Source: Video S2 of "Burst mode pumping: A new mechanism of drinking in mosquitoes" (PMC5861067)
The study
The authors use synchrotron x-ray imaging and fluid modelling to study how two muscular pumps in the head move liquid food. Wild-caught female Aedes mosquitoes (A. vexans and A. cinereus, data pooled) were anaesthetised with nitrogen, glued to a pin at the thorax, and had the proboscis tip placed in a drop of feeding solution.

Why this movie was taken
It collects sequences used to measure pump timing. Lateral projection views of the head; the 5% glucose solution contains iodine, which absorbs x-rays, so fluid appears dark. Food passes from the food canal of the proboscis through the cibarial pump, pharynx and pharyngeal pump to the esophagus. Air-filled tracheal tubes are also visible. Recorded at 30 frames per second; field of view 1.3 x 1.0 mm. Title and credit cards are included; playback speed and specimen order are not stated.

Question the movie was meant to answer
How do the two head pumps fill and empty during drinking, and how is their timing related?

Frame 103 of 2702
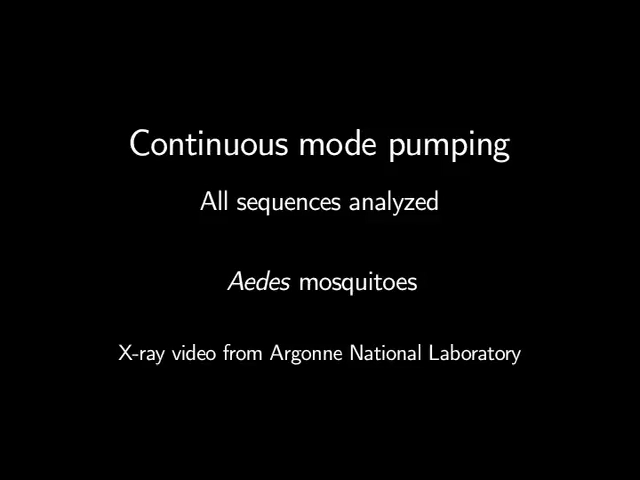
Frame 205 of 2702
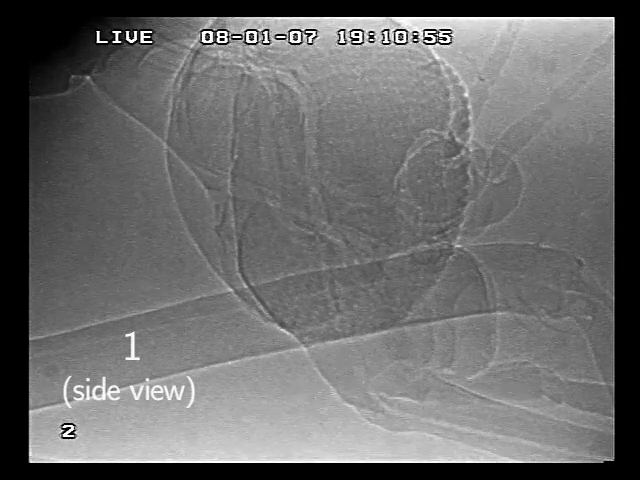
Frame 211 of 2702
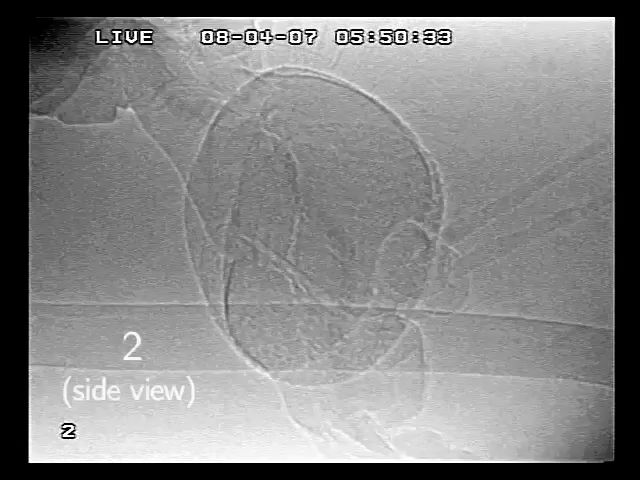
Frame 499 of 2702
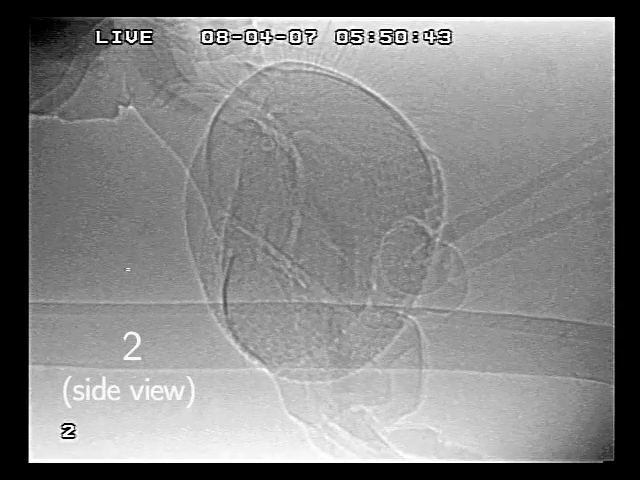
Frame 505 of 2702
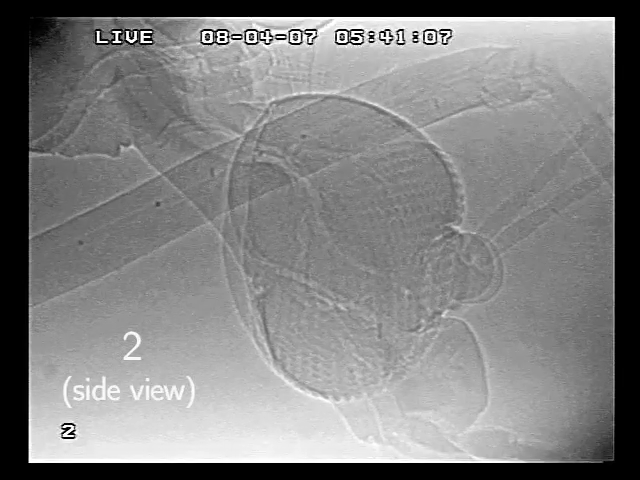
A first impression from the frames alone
Sequence just before a burst shows isolated tracheal lifts that do not follow the cibarial cycle. This sequence ends about two seconds before a companion clip of the same head pose that shows a burst stroke. Here the cibarial pump keeps stroking but the trachea above the pharyngeal pump lifts only at isolated moments (up to about 6 µm). In the recording made about ten minutes earlier (frames 505-991) the lifts were moderately tied to cibarial clearing. Loosening of coordination between the pumps, or a rise in resistance from a bubble or blockage, could precede a burst. This is inference; pose and leg overlap also differ between the recordings.

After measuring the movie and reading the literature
Isolated pump lifts: probably a frame-sampling illusion
A mosquito's second throat pump seemed to miss beats before a giant gulp, but only every fifth film frame was available, and just before that gulp, where frames were denser, its lifts came regularly and followed the first pump.

A drinking mosquito works two pumps in series. The cibarial pump fills first, the pharyngeal pump follows, and an air-filled trachea above the second pump is displaced. The claim was that in the ten seconds before a giant 'burst' stroke the trachea lifts only now and then, out of step with the cibarial pump.

First, what could not be tested: only every fifth frame of this clip was available, so nobody can count lifts per stroke in it from these files.

The lifts are real: 7 of 59 samples exceed 1 px, up to 4 px (about 9 um), with the head outline steady to 0.12 px. The burst does follow about two seconds later.

Their isolation is what sparse sampling would produce. The burst movie continues this recording at 15 Hz. There lifts last about one sample and recur every 8-10 frames, and 3 of 3 interior cibarial peaks are followed by a lift one sample later, matching the paper's 69 +/- 24 ms. A fourth peak, at the first frame, has no lift; it lies at the filter edge but counts against. This is one female and 1.2 s. In a second female, 11 tracheal excursions are regular near full rate, and taking every fifth frame leaves 3-5 of them. Her excursions have the opposite sign, so they illustrate sampling, not the same waveform, and her cibarial signal was too noisy to test coupling.

Inside the clip the measurements are weak both ways. Lift against cibarial darkness gives r = -0.37, but control regions reach 0.38 in size. Simulated perfect coupling gives medians near -0.1, so a weak correlation at this sampling cannot show loose coupling. Cibarial and lift spectra peak at 2.67 and 2.05 Hz, which do not match.

One residue counts against sampling alone. After frame 271 lifts are fewer and smaller (3 of 47 against 4 of 12; p = 0.026, post hoc). A regular ten-frame stroke explains it (P = 0.36); other settings fit poorly (P = 0.002-0.07). A passing drop in pharyngeal stroke size is possible; Fig. 1f shows amplitude varying within a bout.

The comparison recording is unsafe too: it begins about two seconds after another burst. I did not recompute its coupling.

The paper measured pumping at every frame, uses tracheal displacement as confirmation, and found 'no clear pattern' to bursts. The nearest other paper opened, PMC4604556, reports synchronised pumps in other species. Nothing new is established. Loosened coupling before a burst is not supported; undersampling is the likeliest cause (about 70%), inferred for this clip rather than shown.

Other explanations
A. Coordination loosens before the burst (about 7%). FOR: sparse lifts 2-12 s before it; unmatched cibarial peak at frame 103; differing spectral peaks. AGAINST: 3 of 3 interior peaks followed by lifts in the last 1.2 s; a regular tracheal rhythm in another female in a stretch ending about 1 s before her next burst.
B. Passing fall in pharyngeal stroke size, unrelated to the burst (about 18%). FOR: 3 of 47 late against 4 of 12 early lifts; most simulations P 0.002-0.07; amplitude varies within a bout in Fig. 1f. AGAINST: a regular 10-frame period explains it (P = 0.36); post hoc split; lifts are 2.2-2.4 px at 05:50:44.
C. Bubble or blockage (about 3%). FOR: the paper links some bursts to air. AGAINST: none noticed in frames viewed; not measured.
D. Drift or noise (about 2%). Outline SD 0.12 px.
Separately, the comparison recording (frames 505-991) begins about 2 s after burst 17 (05:41:05), so it is not burst-free; its coupling was not recomputed.

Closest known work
PMC5861067 (opened; source, nearest): same clips; pharyngeal stroke follows cibarial stroke, tracheal displacement as evidence, no pattern to bursts. Differs: no stroke-by-stroke coupling before bursts in what I read.
PMC4604556 (opened by keyword; Anopheles sinensis, Aedes togoi): pumps synchronised in each feeding cycle, cibarial before pharyngeal, 3.9 +/- 1.2 Hz in Ae. togoi. No bursts in the passages read.
Left as new: nothing established; at most an untested dip in pharyngeal stroke size. Three searches gave no other paper on the point.

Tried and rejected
Patch tracking by cross-correlation: unstable references; replaced by a profile across the tracheal arc with a head-outline control (in the burst movie that outline itself has SD 0.29 px). PCA of the cibarial region was dominated by leg and trachea edges; replaced by a small ROI with SD 1.56 and 1.16 against control boxes 0.41-0.80. S1 cibarial ROIs too noisy. Not run: control boxes at lag -1, coupling in frames 505-991, separation of interlaced fields. The simulation uses templates from only three strokes.

